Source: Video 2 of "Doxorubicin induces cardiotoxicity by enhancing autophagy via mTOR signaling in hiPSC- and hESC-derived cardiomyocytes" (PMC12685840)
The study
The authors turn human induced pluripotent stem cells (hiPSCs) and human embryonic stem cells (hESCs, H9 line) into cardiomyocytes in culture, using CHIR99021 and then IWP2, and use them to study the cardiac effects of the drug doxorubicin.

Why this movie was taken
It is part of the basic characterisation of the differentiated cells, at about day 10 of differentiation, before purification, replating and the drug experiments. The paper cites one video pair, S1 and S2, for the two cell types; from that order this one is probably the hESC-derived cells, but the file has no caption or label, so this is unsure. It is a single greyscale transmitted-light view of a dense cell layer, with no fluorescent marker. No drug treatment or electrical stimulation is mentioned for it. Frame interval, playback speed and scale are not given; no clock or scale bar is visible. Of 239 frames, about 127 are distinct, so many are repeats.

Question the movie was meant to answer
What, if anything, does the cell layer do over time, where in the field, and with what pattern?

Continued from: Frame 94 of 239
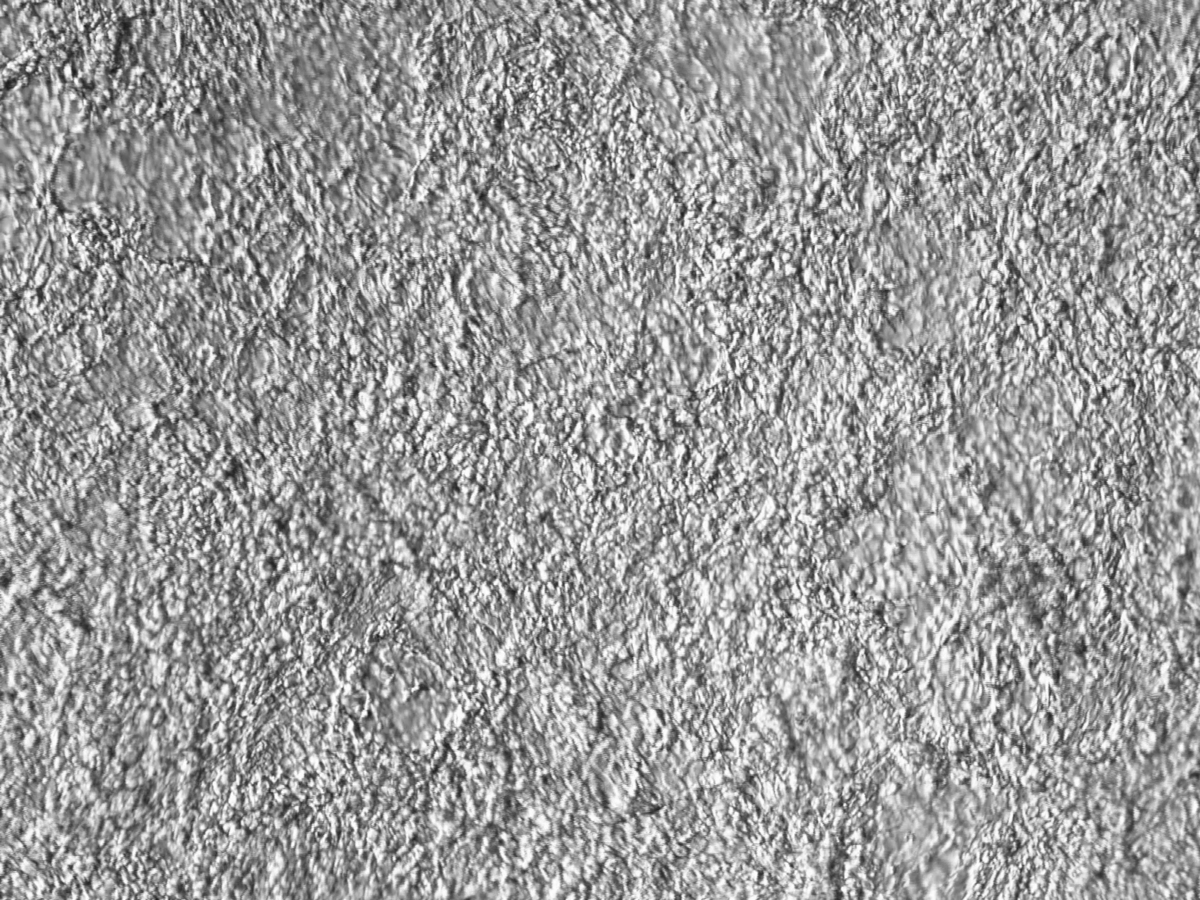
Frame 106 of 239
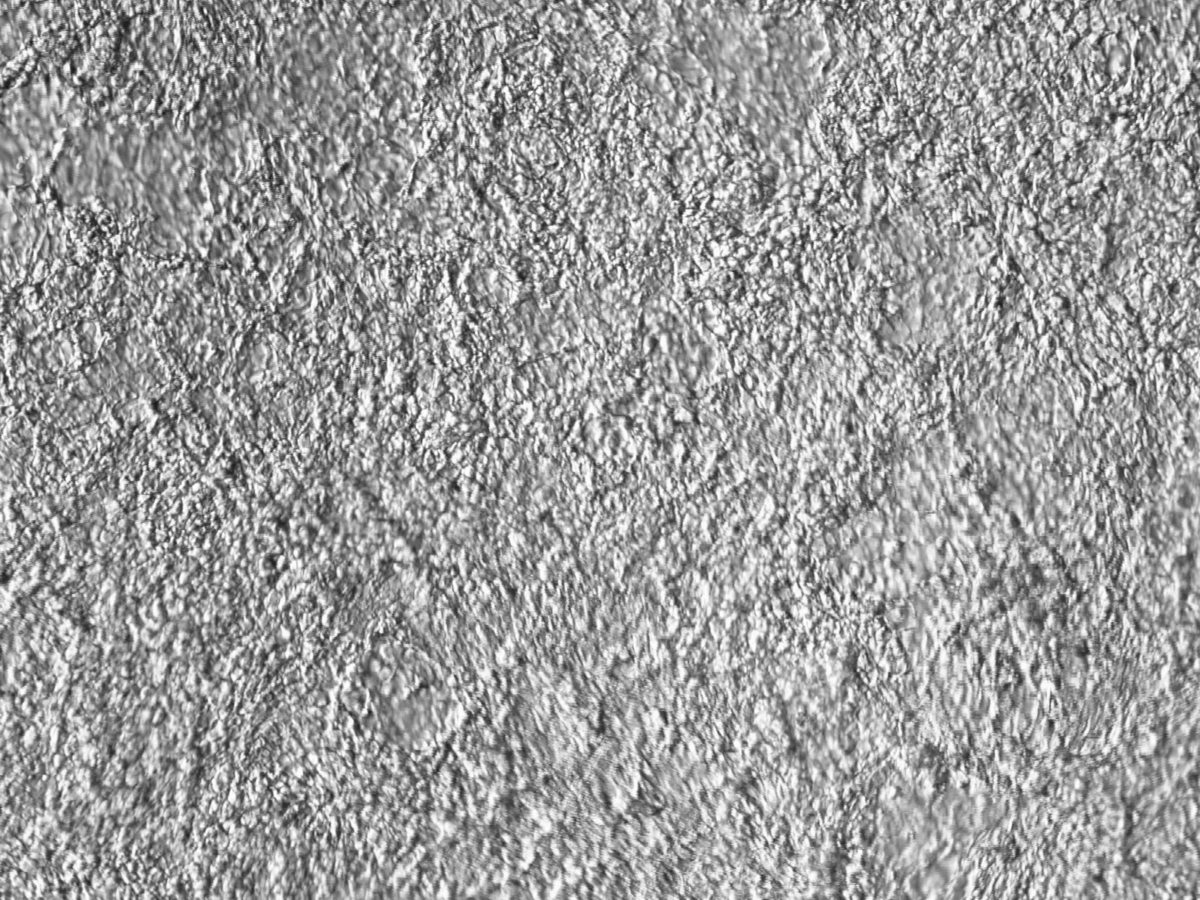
The sheet lengthens again between the right-hand island and the dark cluster, in two steps. In the first, soon after the interval begins, the right island, the upper centre and the cells around the upper-left island shift together by roughly 0.2 to 0.3% of the field width, while the lower-right tissue moves the opposite way, so the tissue between island and cluster lengthens by a little over 1%. In the last step the cluster and lower-right tissue move further from the island, adding about 0.7%, and fringes strengthen along the lower edge and lower centre, where cells were moving fastest as they were captured.

The layer has returned to nearly the lengthened arrangement seen at the first step of the earlier cycle, so the same deformation is recurring. In this patch, myocytes are probably relaxed or being stretched by others, while fringes lower down suggest that cells there are already shortening or recoiling. Movement therefore seems to be at different stages in different regions. Coupled excitation passing across the sheet would do this, but so would passive tugging.

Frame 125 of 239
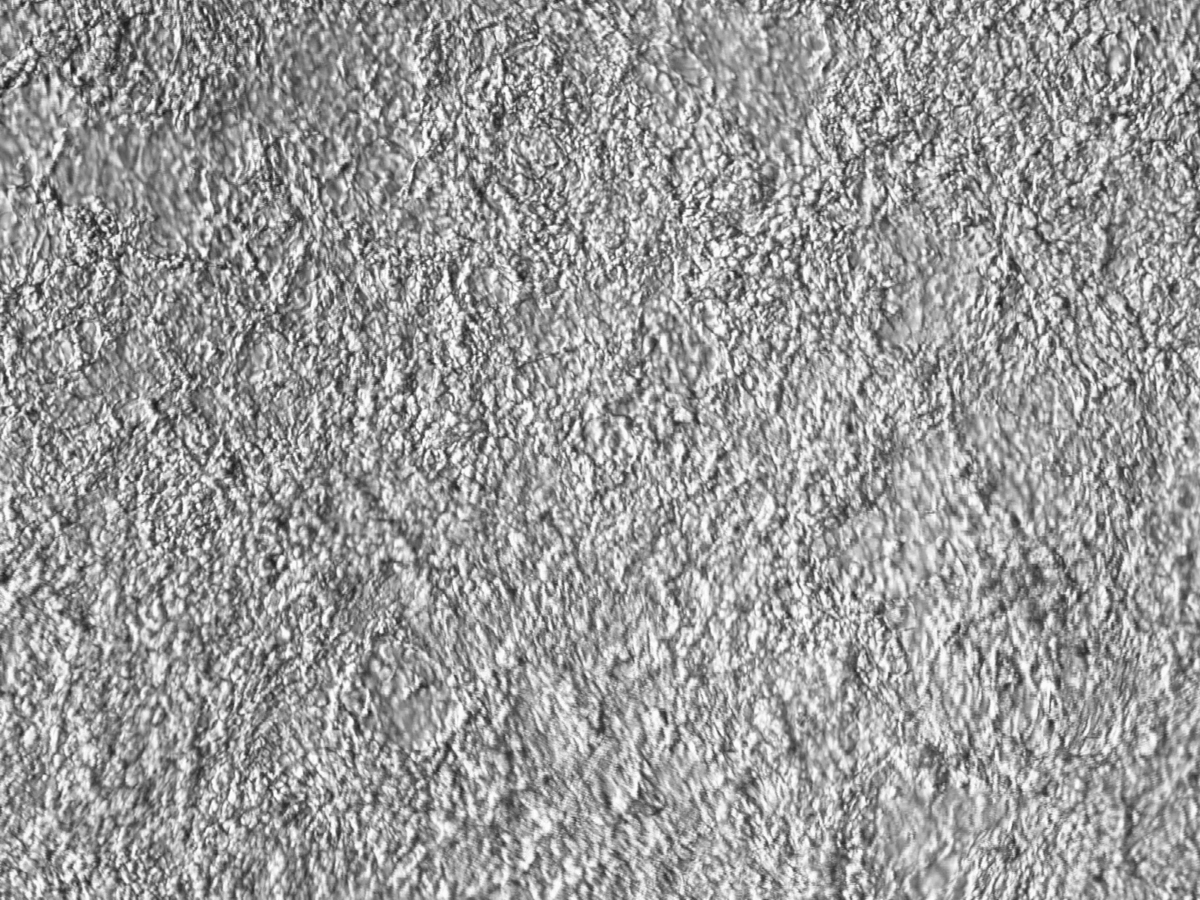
The sheet is held at the moment it reached in the last step. The cluster, the lower-right tissue and the upper-left cells keep their spacing exactly, and the fringes along the lower edge stay unchanged.

Fringes record movement within a single frame, so cells that had truly stopped would have lost them. The tissue was therefore probably caught in mid-movement and its image repeated, and neither a contracture nor a long rest needs explaining. How far or how fast the lower cells went on moving is not recorded.

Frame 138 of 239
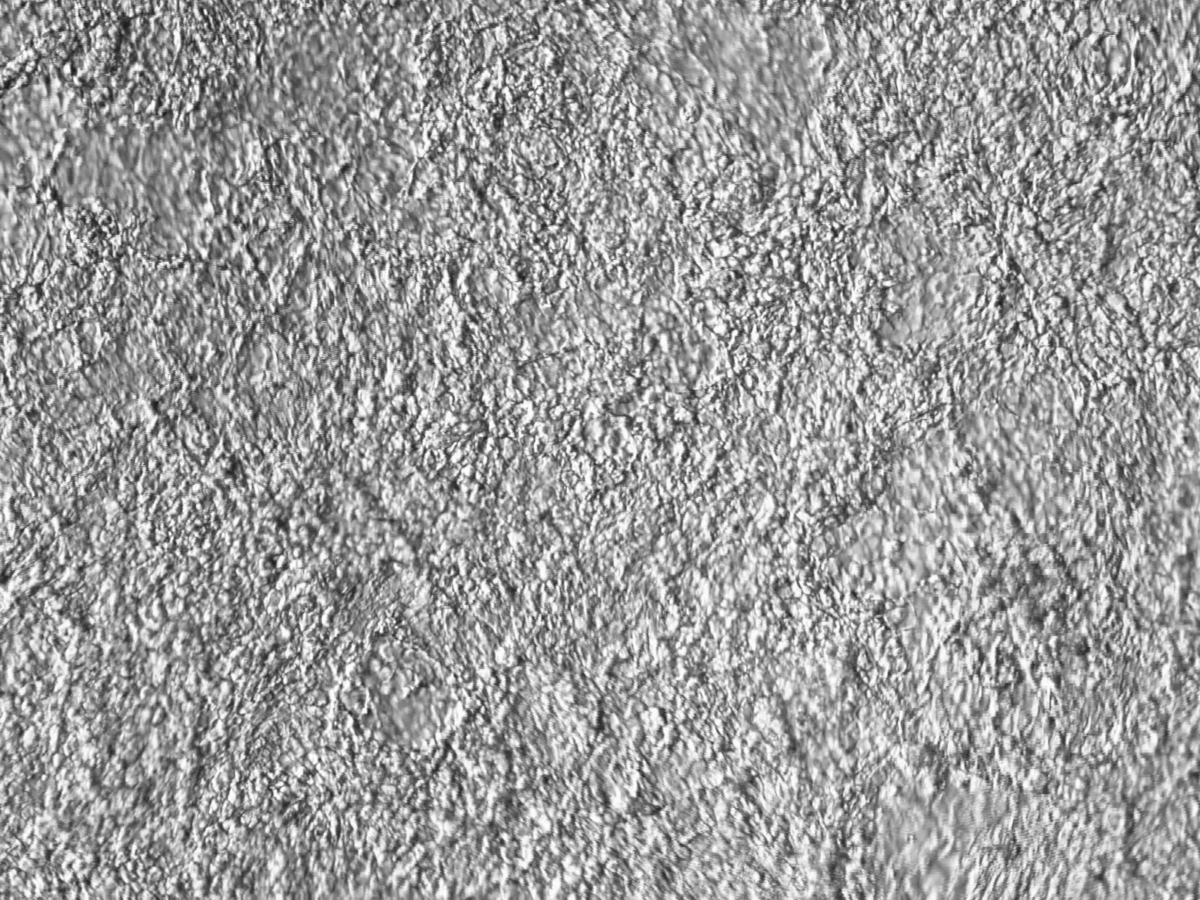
The sheet shortens and lengthens again between the right-hand island and the dark cluster, repeating the earlier cycle. In the first step the island and the tissue below it move toward the cluster by about 0.3 to 0.4% of the field width, the lower-right tissue moves to meet them, and the tissue between shortens by about 1.7%. Fringes have left the lower edge and now lie beside the upper-left island. In the last step the island swings back, the tissue lengthens by about 1.2 to 1.6%, and the layer regains the spread arrangement it has shown before.

Repeated return to the same two arrangements is what spontaneous beating predicts: calcium-driven cross-bridges shorten the muscle, then calcium clearance lets the attachment to the dish and stretched neighbours restore it. Fringes shifting from the lower edge to the upper left fit movement reaching different regions at different times, which could be conduction through gap junctions or mechanical pull. Time is lost at each step, so neither the order nor a beat rate can be read from this pair.

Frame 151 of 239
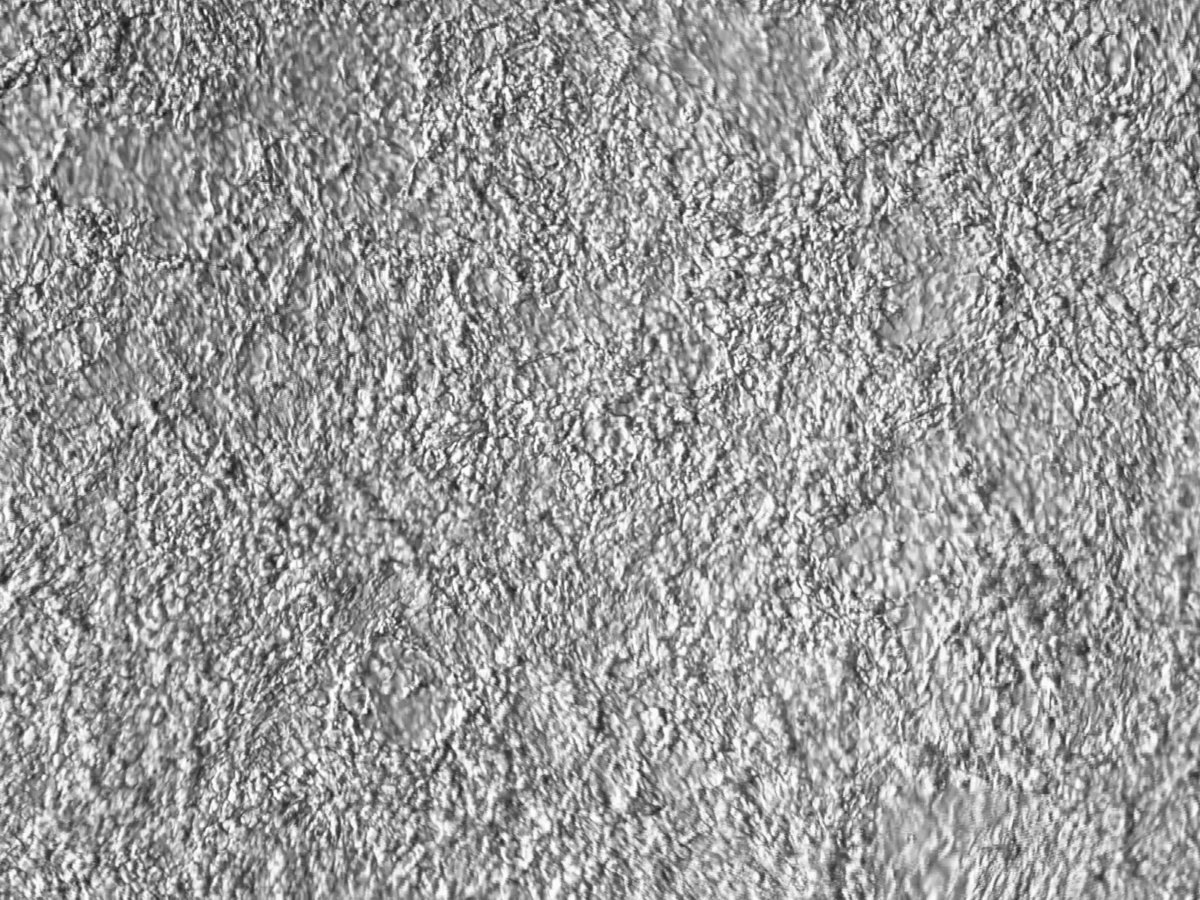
The sheet is held once more, at the spread arrangement reached in the last step. From the lower centre to the right-hand island and the dark cluster, every cell group keeps its spacing, and a slight even change in texture near the end comes without movement, as a compression refresh would.

The tissue between island and cluster is near its longest here, so myocytes in that patch are probably relaxed or stretched, with few cross-bridges pulling. Whether they rest there for any length of time is unknown, because the recording and not the tissue is standing still.

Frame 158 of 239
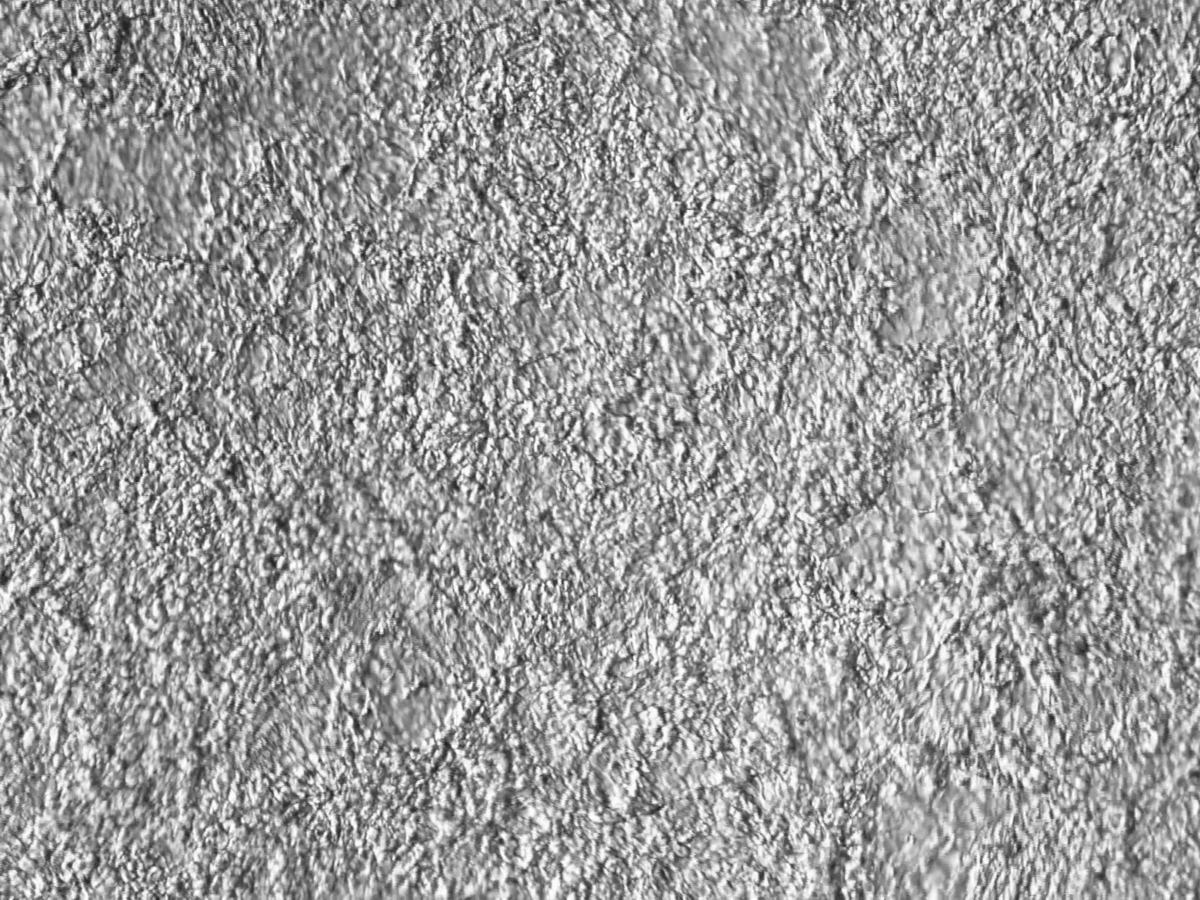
The right side of the sheet swings toward the lower edge and back within this short interval, while the upper-left cells hardly join the first step. The right-hand island, the dark cluster and the lower centre first move together by 0.2 to 0.45% of the field width, and strong fringes around the island show that its cells were moving fast. In the last step they swing back, the cluster overshoots its earlier place, and crisp, rounded borders return. Left-side cells then shift slightly the opposite way.

Because island and cluster travel nearly together, the tissue between them changes length by less than about 0.6% in either step. The island cells are probably being carried or pulled as much as shortening themselves, and the strain must fall elsewhere, including between the right and the still left side. Fast displacement and return fit excitation-contraction coupling: calcium release engages cross-bridges and clearance lets the tissue spring back. Fringes have now appeared at the lower edge, around the right island and in the upper left at separate moments, so these regions do not move in unison. Origin and rate stay hidden by lost time.

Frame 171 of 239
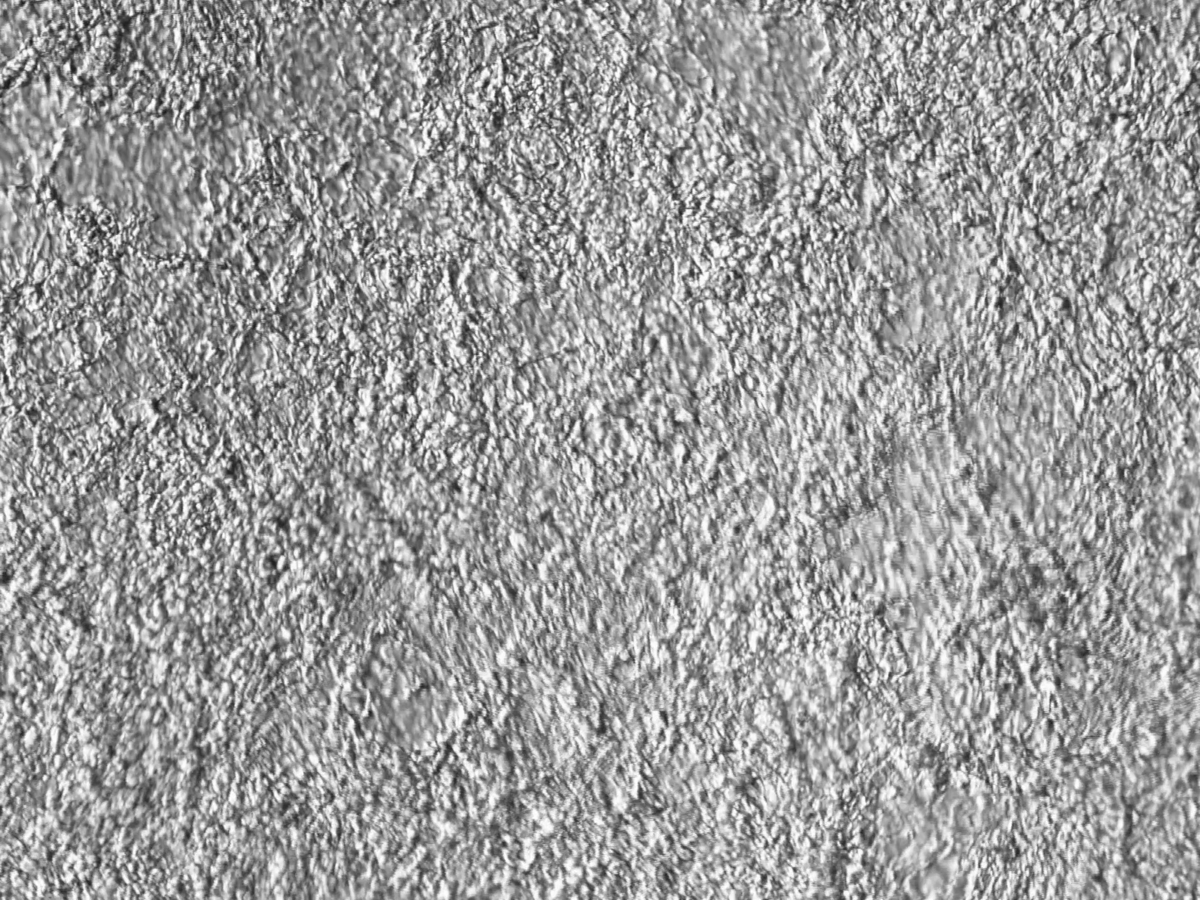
The lower right of the sheet moves abruptly in the last step, after the same moment has been held. The dark cluster and the lower-right tissue shift away from the right-hand island by about 0.4% of the field width, the lower centre follows by half as much, and the cells around the upper-left island move slightly the opposite way. The tissue between island and cluster lengthens by about 1%, and strong comb-like fringes fill it, so its cells were moving fast as they were captured.

Opposed movement on the two sides favours real local forces over a focus change or a jolt to the dish. Myocytes toward the lower edge could be shortening and drawing the cluster with them, which would stretch the patch beside the island before it contracts in turn; the same lengthening could also come from that patch relaxing. One step cannot separate these. The second passage of fringes through the lower centre shows that this region takes part repeatedly.

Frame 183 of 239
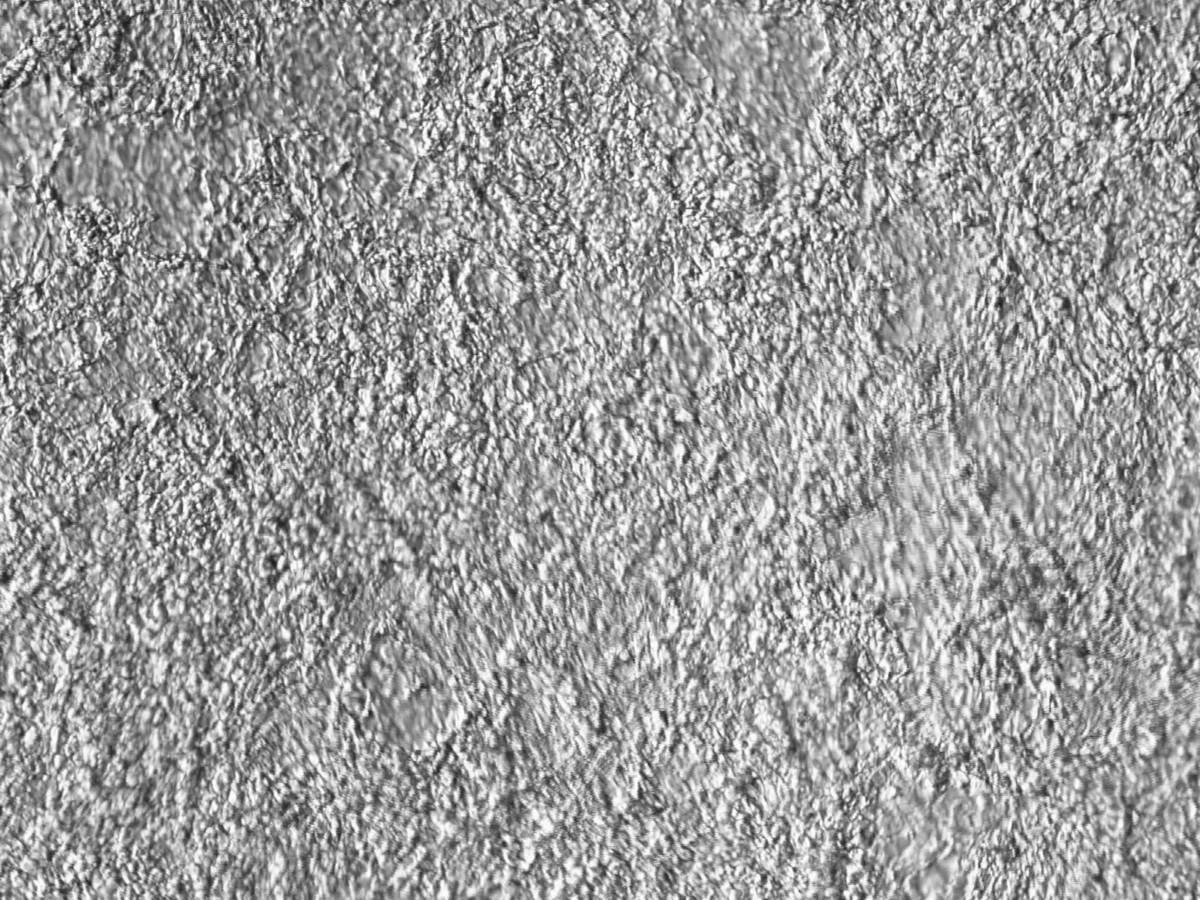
The sheet shows no new activity, because the moment reached at the last step is held. The cells between the right-hand island and the dark cluster keep their places exactly, and the comb-like fringes among them persist unchanged. Cells that had locked into a contracture would have lost those fringes once movement stopped, so the recording is repeating one instant of a moving tissue.

The earlier streaked stretches held in the same way. The living layer was probably still in mid-beat, with calcium-activated cross-bridges pulling on some cells and others being stretched or recoiling, but neither the duration of shortening nor the speed of relaxation can be taken from this stretch.

